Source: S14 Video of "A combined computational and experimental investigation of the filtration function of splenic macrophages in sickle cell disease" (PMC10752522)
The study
The authors combine microfluidic experiments with particle-based simulations to study how macrophages interact with red blood cells from sickle cell disease patients, testing oxygen level, flow velocity, hematocrit, red cell aggregation and red cell shape.

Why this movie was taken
It is the experimental half of a varying-velocity test, paired with a simulation. Human THP-1 macrophages, differentiated with PMA, sit on the floor of a microchannel; IgG-treated sickle red cells (HbSS patients), suspended in PBS at about 1-2% hematocrit, flow past under hypoxia (2% oxygen) at 37 °C. The text says the velocity is lowered in steps from 1000 to 100 µm/s; the caption says it varies continuously. Single panel, greyscale light microscopy on an inverted microscope; no fluorescent marker is described. No clock or scale bar is visible in the two frames supplied; frame interval is not stated. Macrophages in the study are about 16-22 µm across.

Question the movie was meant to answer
How does flow velocity affect the interaction between sickle red cells and a macrophage under hypoxia?

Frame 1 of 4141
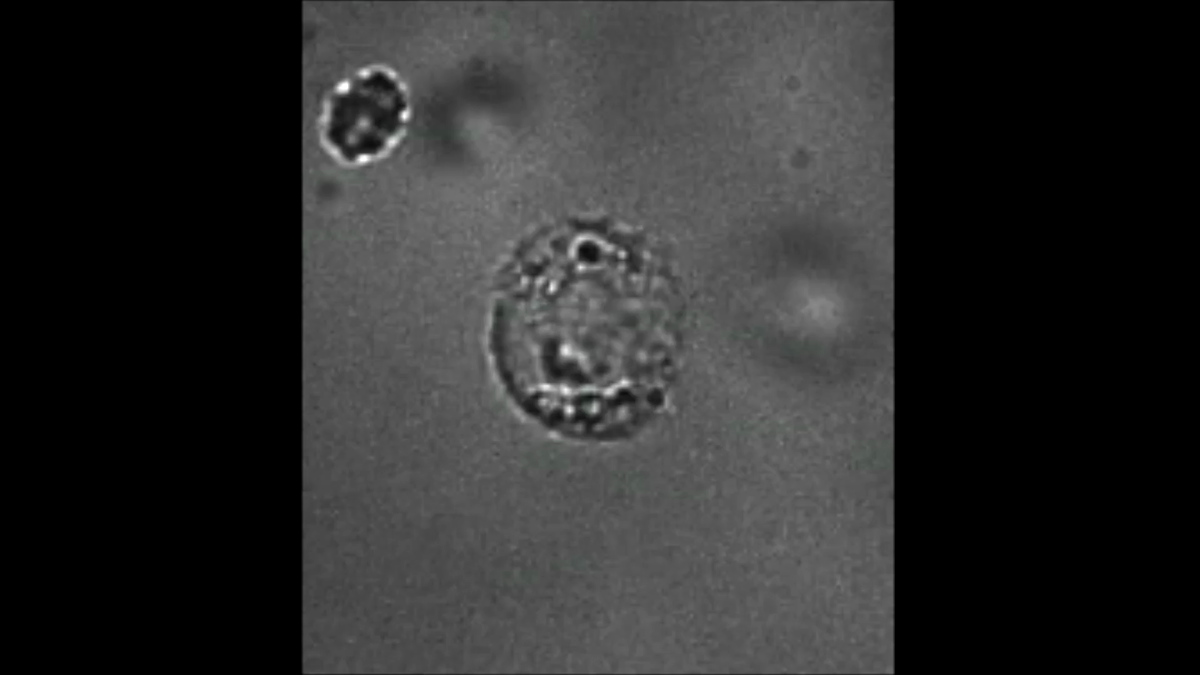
This is a stripped-down model of the spleen's red-cell filter: one THP-1 macrophage anchored to a channel floor, with IgG-coated sickle red cells carried past it. From other work, Fcγ receptors on the macrophage bind the IgG, and enough bonds can hold a red cell and trigger engulfment. At 2% oxygen, deoxygenated HbS tends to polymerise, stiffening red cells and sickling some of them, which changes how they meet and grip the macrophage. Flow sets the contest: faster flow shortens each contact and pulls harder on new bonds, while slower flow should give bonds time to accumulate. Lowering the velocity probes where capture begins to win.

At the start, the macrophage is rounded and has no red cell clearly attached to its rim. Its cytoplasm is packed with granules and vesicles, crowded at two opposite edges around a smoother centre that is probably the nucleus. One compact, dark body may be a vacuole, lipid droplet or ingested material; a still frame cannot say. A dark, knobbly cell nearby, a little under half the macrophage's width, fits a dense or crenated red cell, but it is not touching. Blurred shapes are probably cells at another depth. Whether anything is moving cannot yet be judged.

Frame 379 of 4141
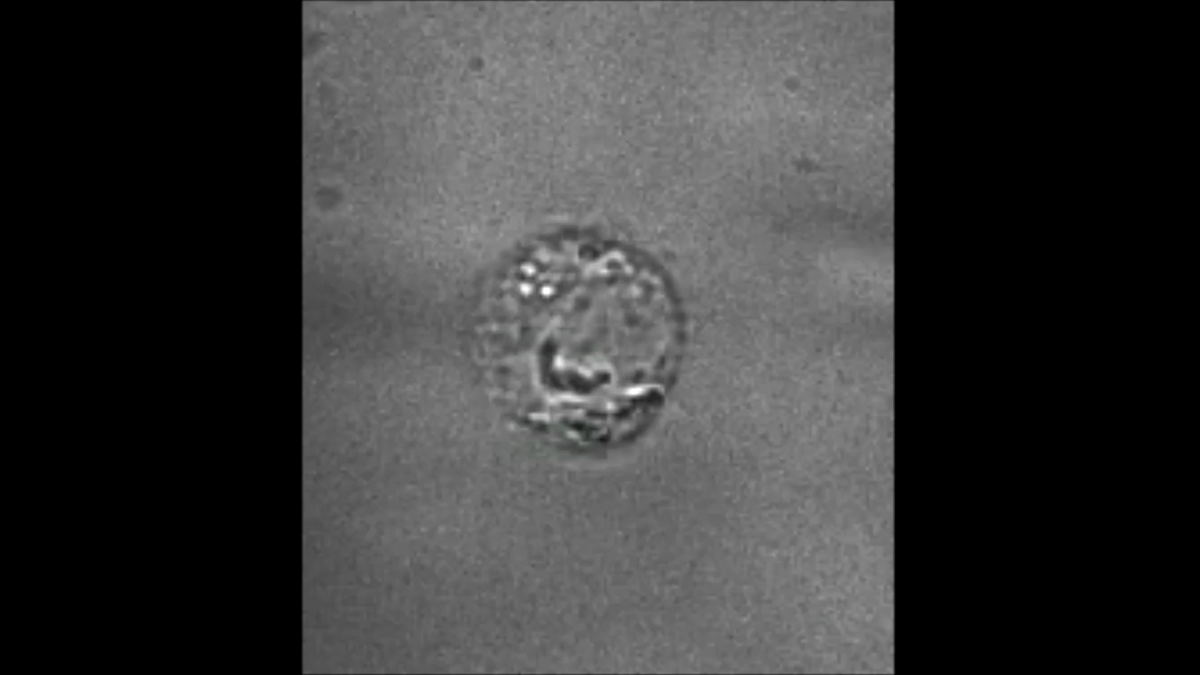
Red cells are being swept past the macrophage faster than it can hold them. Most smear into streaks during single exposures, and none remains on its rim at the end. Several crossed or grazed the macrophage; one bright cell lay slanted along its curve, against or just above the rim, but was gone by the next sampled view. It may have brushed the membrane or passed overhead. If it did touch, too few IgG–Fcγ receptor bonds probably formed, or lasted, to resist the drag. The knobbly cell from the start was not fixed either: it crept downstream, gathered speed and left within about thirty frames, most likely rolling near the floor, where flow is slowest. Cells near the floor therefore travel much more slowly than those streaking above them.

The macrophage stays anchored and rounded, with no visible phagocytic cup. Its granules largely keep their arrangement; the brighter vesicles, fading compact body and altered rim could reflect a focus shift as much as intracellular change. This fits contact too brief for capture at high velocity, though the speed at this point is not given.

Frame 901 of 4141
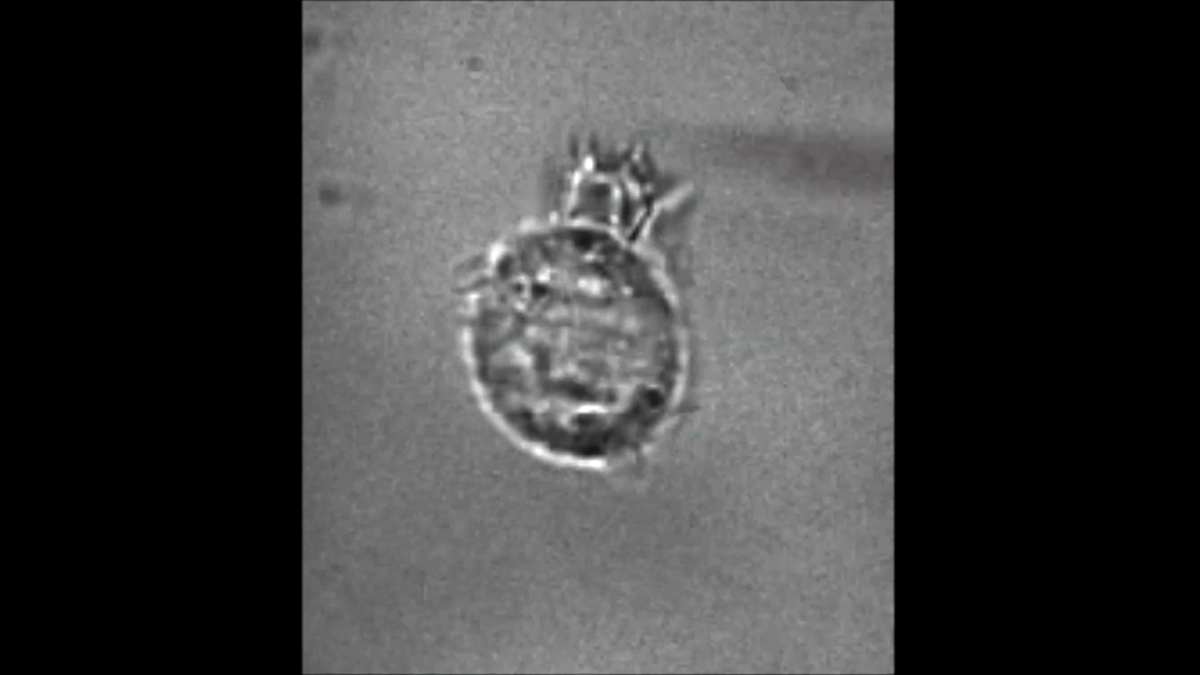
The macrophage has probably caught its first red cell. A jagged cell tumbled in slowly, touched the upstream shoulder of the rim and stayed, and soon spread into a body with several straight spicules, under half the macrophage's width. A fainter pointed body beside it folded down along the rim, so the capture may be two red cells. Their spikes and stiff outlines fit sickling by HbS polymer, and they kept their place when another red cell struck them. IgG–Fcγ receptor bonds probably supply the grip, though spicules could also snag the membrane.

Before this, many red cells still streaked past, but several crenated or elongated ones tumbled by in sharp outline, probably close to the floor, and some grazed the rim without staying. Contact alone was therefore not enough. Whether the imposed flow had slowed is not shown.

Fine projections appeared on the macrophage's downstream shoulder well before this capture, with a short thread on the opposite side of the rim. They are probably filopodia, and binding cannot have triggered them. No phagocytic cup is visible. The bright outline appeared within a few frames and then persisted, so it probably reflects refocusing rather than activation.

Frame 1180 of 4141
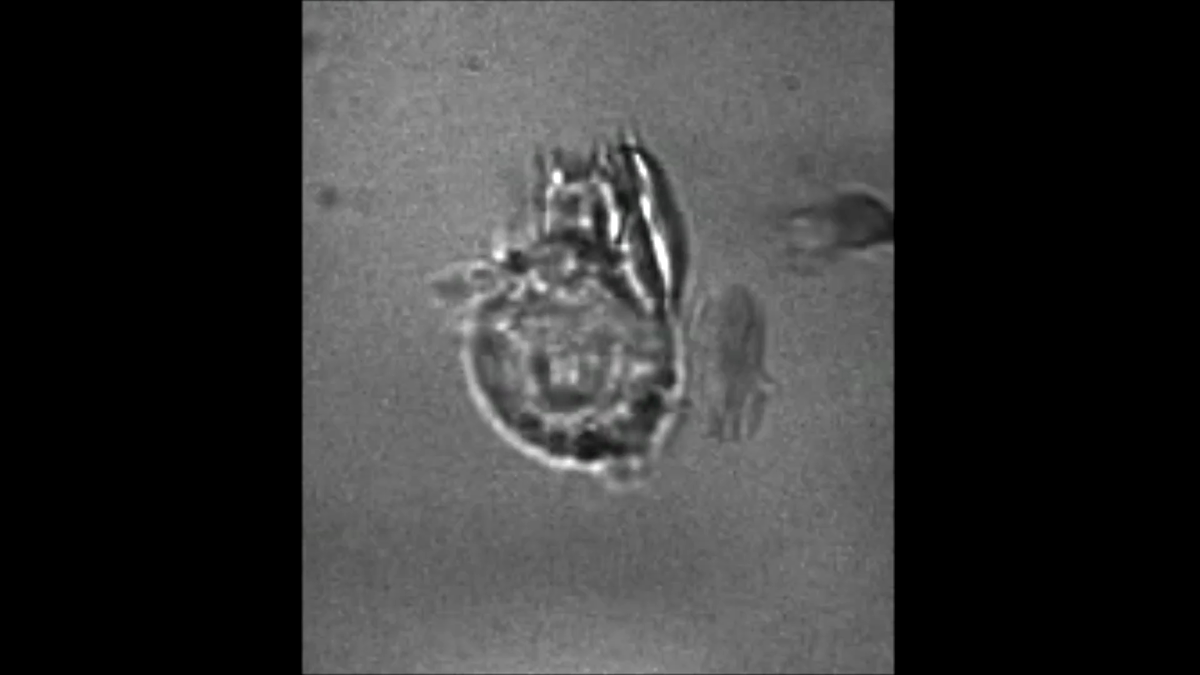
The macrophage now holds two red cells, so capture has begun to win over drag. The spiculated cell has kept its place and shape as others passed, which makes a lasting attachment more likely than a ruffle. A long, spindle-shaped sickled cell then arrived beside it. Its free end first stuck out from the rim, then swung in to lie along the macrophage's flank and has stayed there. It was probably tethered at one region before flow pressed it inward, letting more IgG–Fcγ receptor bonds form along its length. The first cell shifted slightly as this happened, probably nudged by its neighbour.

Several unattached red cells are now sharp enough to show their shapes, consistent with slower flow and longer contacts. One lies just off the rim, not clearly bound.

Cytoplasm beneath the first cell has darkened and the rim there is less distinct. This could be early membrane remodelling, overlap or focus; no engulfment is evident. On the opposite flank, the fine projections now resemble a small leaf-like protrusion.

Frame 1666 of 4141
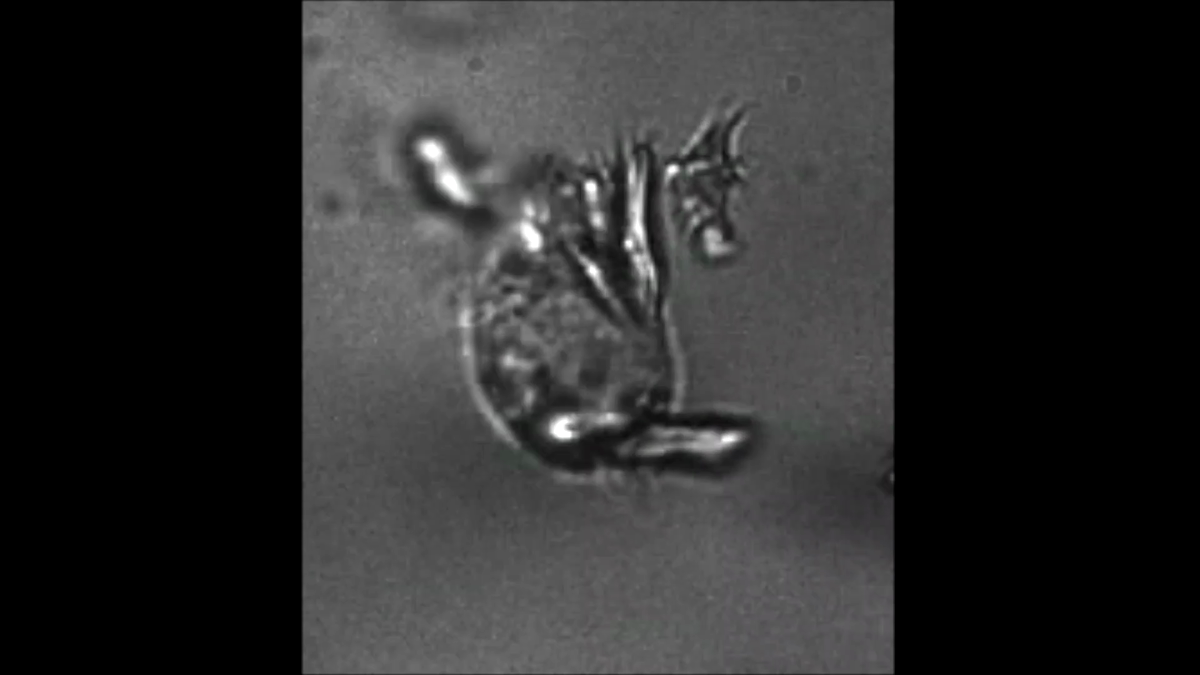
The macrophage has gained a third tethered red cell, and that cell briefly became a trap itself. The elongated cell lying off the rim was caught at one tip, where the macrophage's edge was drawn into a short cone with a fine thread. Its free end then swung away from the rim until it pointed upstream, into the oncoming flow. Drag alone should not hold it there, so the contact probably resists turning, or the free end rests on the floor or in the slow flow ahead of the macrophage.

A spiculated cell hooked onto that free end and stayed for roughly eighty frames, until a second jagged cell struck it. Both then tumbled along the macrophage's rim and were carried away, while the third cell kept its anchor. The cell-to-cell link was therefore the weaker one. Two angular cells pivoted over the tips of the first captures and were lost in the same way. At the end another spiculated cell sits near those tips, and a bright cell overlaps the rim beside the anchor; neither is clearly bound.

Part of the first complex now reaches farther across the macrophage's outline as a narrow rod, which may be early uptake or a cell tilting over the surface. The leaf-like protrusion shrank to short spikes. Active membrane and cytoplasmic remodelling is likely, though focus contributes.

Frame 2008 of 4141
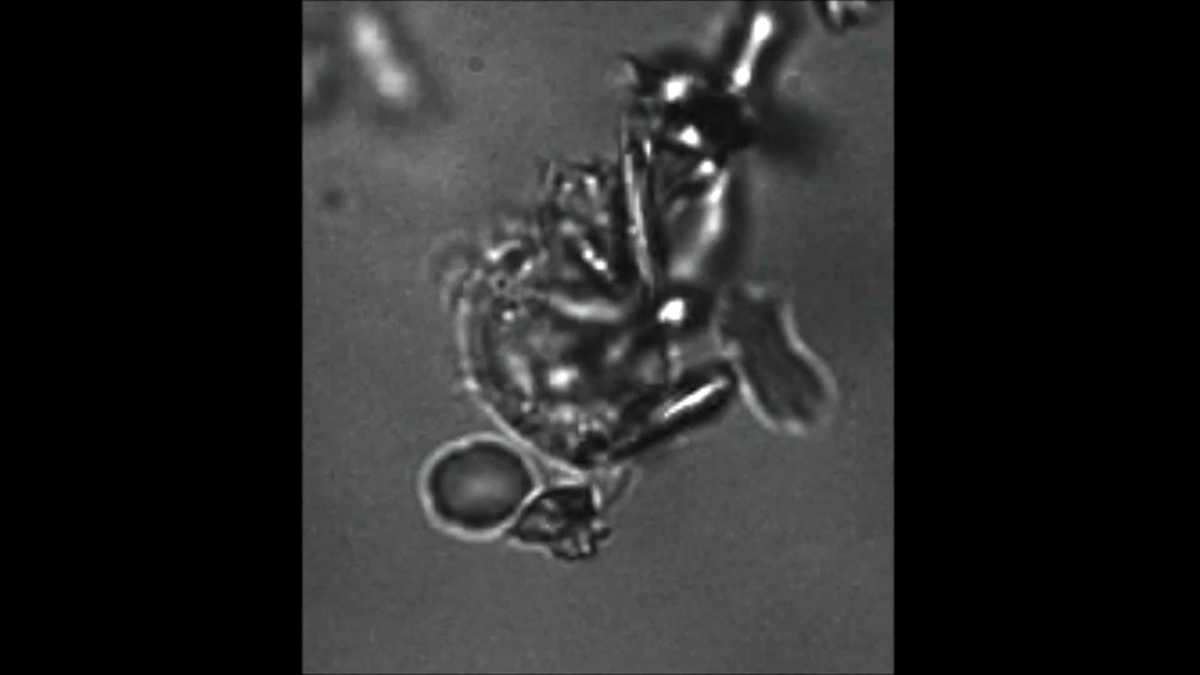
The macrophage's captured red cells now trap others for much longer, so red cells are collecting beyond its own membrane. A spiculated cell met the outer tip of the long spindle cell, turned upright and stayed, and a second jagged cell later locked onto it. Interlocked spicules or cell-to-cell adhesion probably hold both, since neither shows direct contact with the macrophage. In a related chip study, sickle cells likewise gathered where earlier ones had stuck [PMC9963977].

The gap between the spindle and the third cell filled, emptied and filled again. A long cell bridged it with a jagged partner at the third cell's tip; after about fifty frames the bridge was gone, and the partner slid off and settled beside the third cell's anchor. A fresh clump then lodged, leaving a compact cell in the gap and a flat jagged cell at the third cell's tip, and a forked cell joined the outer cluster. These links are therefore reversible. The bright cell overlapping the rim left at once and was only passing.

A round, apparently unsickled cell drifted in slowly, about a twentieth of a macrophage width every seven frames, met the settled jagged cell and moved with it to the rim. Such slow drift fits weaker flow. The third cell keeps its anchor but has swung toward the spindle. A rounded membrane outline on the downstream shoulder may be a bleb or ruffle; no engulfment is evident.

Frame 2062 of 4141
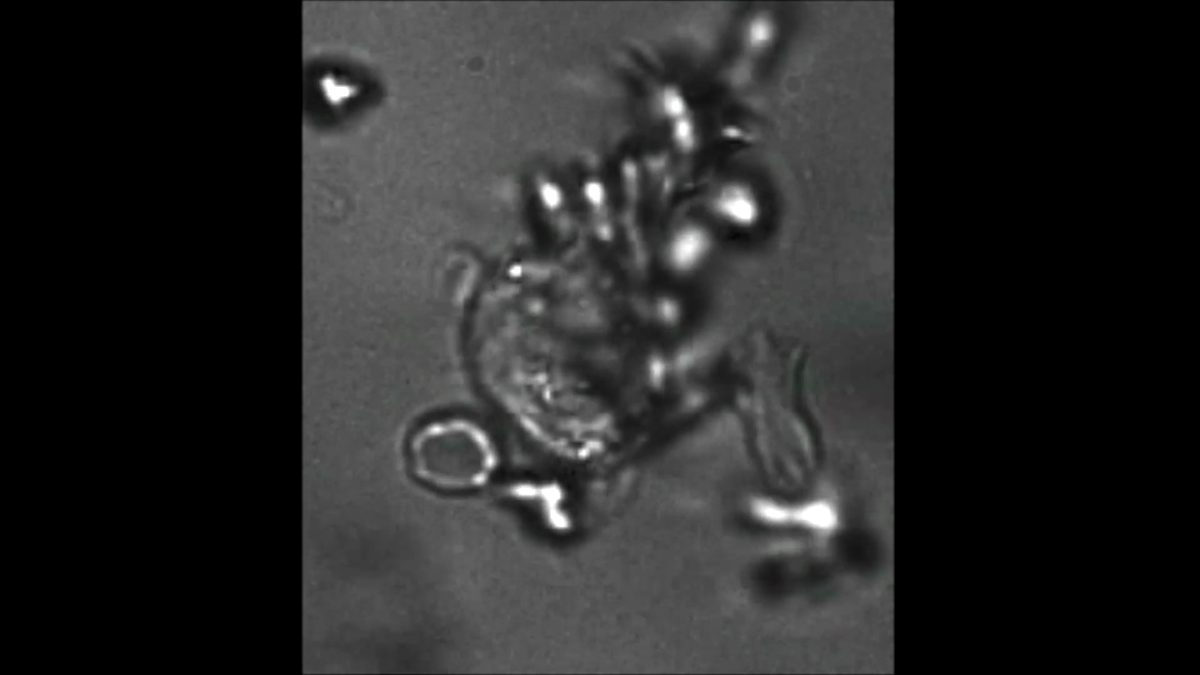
The aggregate on the macrophage is still growing by trapping red cells on its upstream side. A compact red cell drifted in, met the outer side of the cluster beyond the spindle cell, and has stayed there briefly, probably wedged or adhering to other red cells, since it touches no visible macrophage membrane. Two more approach the flat, jagged cell at the third cell's tip, but are not yet bound. That flat cell turned about its contact there, suggesting a small, hinge-like attachment.

Free cells now cross in small steps with sharp outlines, supporting weaker drag and longer contacts than at the start. All visible travel is still toward the side bearing the round cell, so the growing cluster faces the supply.

The round cell shifted slightly along the rim but stayed with its jagged companion, which makes retention likelier. A curled rim protrusion persists on the downstream side. Focus changed across the whole field, so the altered granules and faded inner rod cannot be read as uptake.

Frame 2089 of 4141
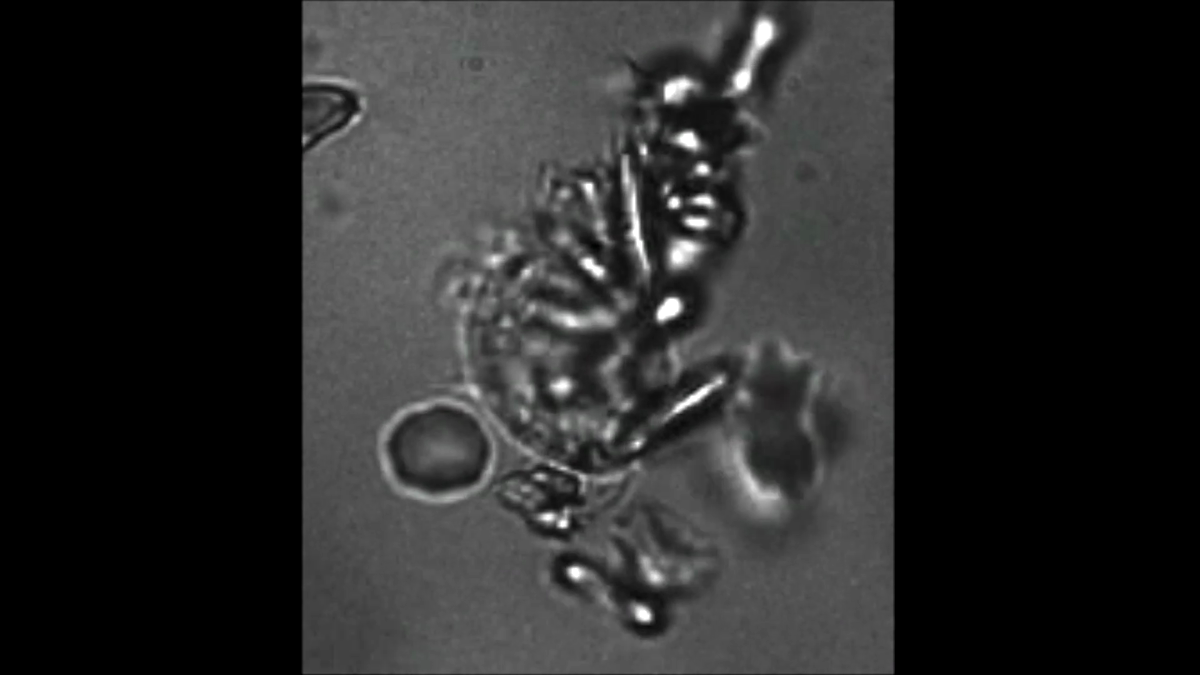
Captured red cells are not efficient traps: even in slow flow, sickled cells can slip past them. The rod-shaped and dumbbell-shaped cells approaching the flat cell went by without staying, turning as they travelled downstream in small steps, the rod more slowly. Both now lie beyond the jagged companion and near, but not clearly touching, the macrophage. Weak drag gives them time near the surface, but bonding still requires membranes to meet closely enough for IgG to reach Fcγ receptors.

The third cell keeps its tip anchor and bearing, and the upstream aggregate has not shed its members. Another blurred cell has just overlapped the flat cell; it may be colliding or passing at another depth.

The round cell crept outward while its companion stayed, narrowing their contact, so its hold looks weaker than I suggested. A thin, looped membrane beside the third cell's anchor may be a ruffle reaching toward the captures. The whole field refocused, so the clearer spicules and altered granules do not show uptake.

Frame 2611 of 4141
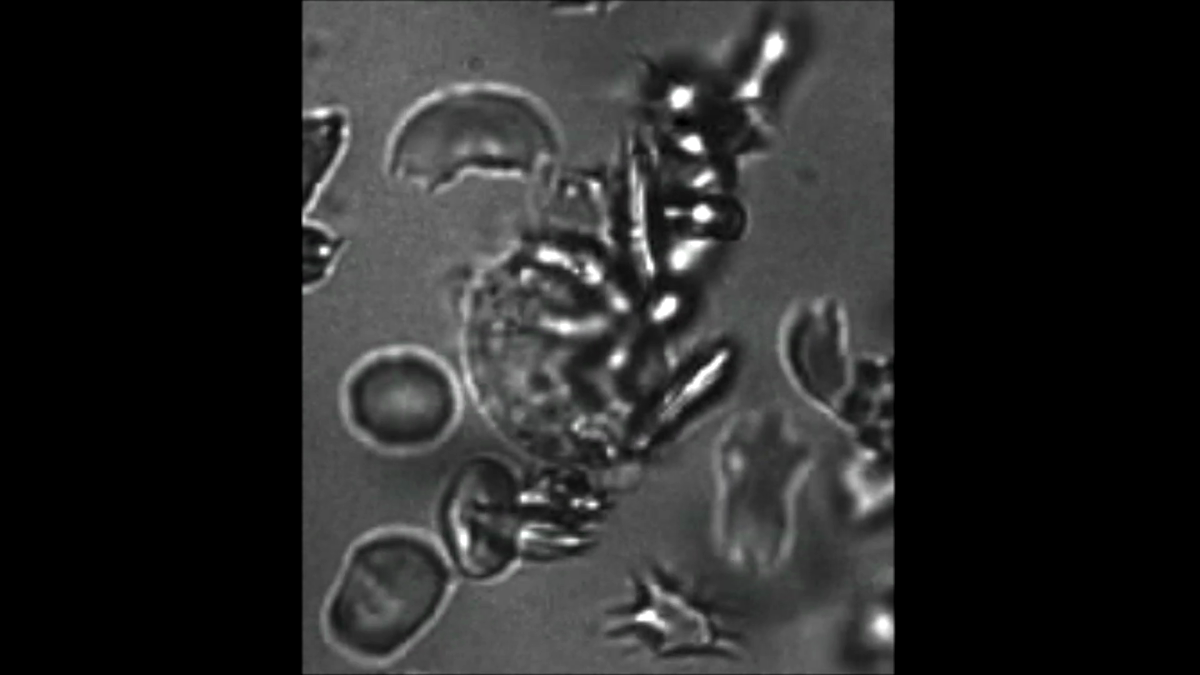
The two red cells that slipped past the flat cell were caught after all, a little farther downstream. The dumbbell-shaped cell turned to show a bowl and lodged against the jagged companion, with its finger-like partner between them, so what misses one trap can be stopped by the next when flow is slow. A large rounded cell later drifted up and stopped beside them.

Drag now looks too weak to clear the surroundings. Two red cells upstream and the flat cell, now separated from the third cell's tip, have barely moved despite no visible macrophage contact. They probably rest on or stick to the floor, so my earlier use of staying put as evidence of capture no longer holds. The round cell's continued presence is equally ambiguous. A crescent cell drifted past the aggregate, blurred, then sharpened and slowed near the macrophage, probably sinking into the focal plane.

The macrophage remodelled its membrane here: the curled protrusion shrank, and finger-like then sheet-like extensions appeared toward the crescent, probably actin-driven. Binding is possible but unproven. The original captures keep their places; curved bands beneath the first cell may be membrane folds, but no closed cup is visible.

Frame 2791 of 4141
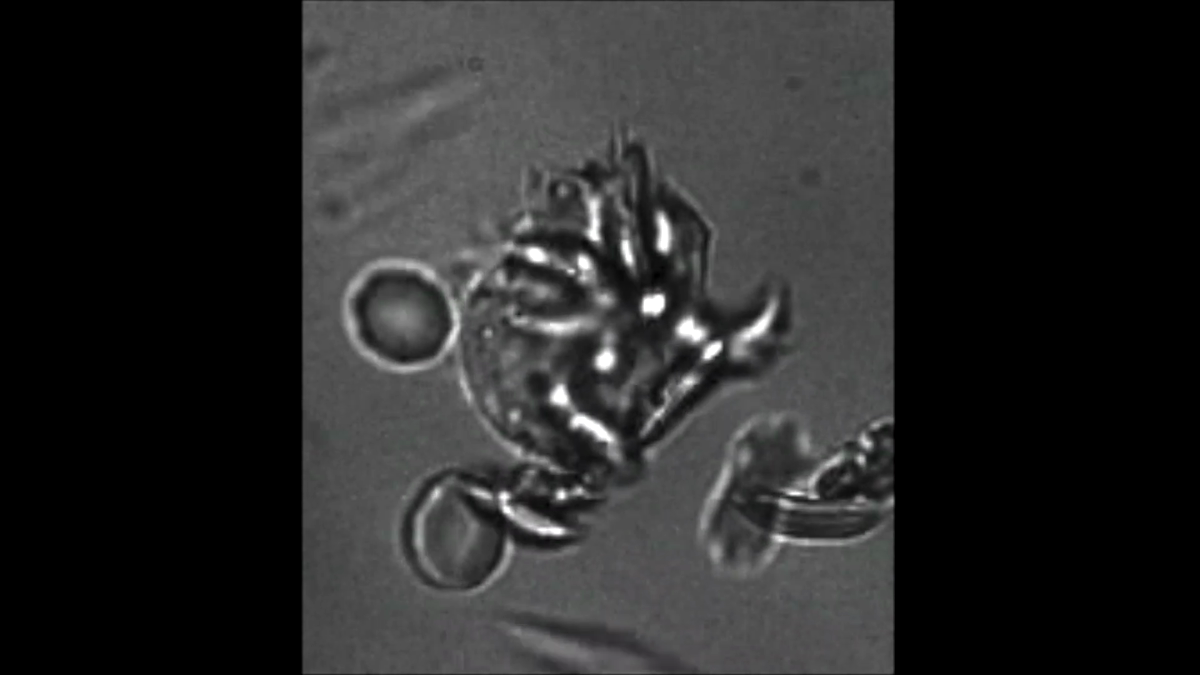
The flow speeds up again, and stronger drag tests every attachment on the macrophage. At first slow flow let cells accumulate: more drifted in and jagged cells piled up beside the third cell. Then cells near the floor accelerated over some sixty frames. One just upstream went from about a thirtieth to about a third of a macrophage width per seven frames before cells became streaks. The change is continuous in the picture, so it is a real rise in velocity and not a cut, although the study describes a decrease.

The macrophage kept its first cells and the third cell's tip anchor, consistent with firmer bonds. The outer upstream aggregate was struck by incoming cells, deformed and torn away, and what remains lies against the rim. The crescent was pressed against the macrophage, then left although the macrophage's extension stayed, so it was not firmly bound. The large rounded cell also went.

The round cell slid to the downstream rim and remains, though it may only be sheltered there. The bowl-shaped cell turned but kept its contact with the jagged companion. The curved upstream cell and its knobbly neighbour slid onto the hourglass-shaped flat cell, and the three now rest together on the floor. The curved bands persist, but no closed cup is visible.

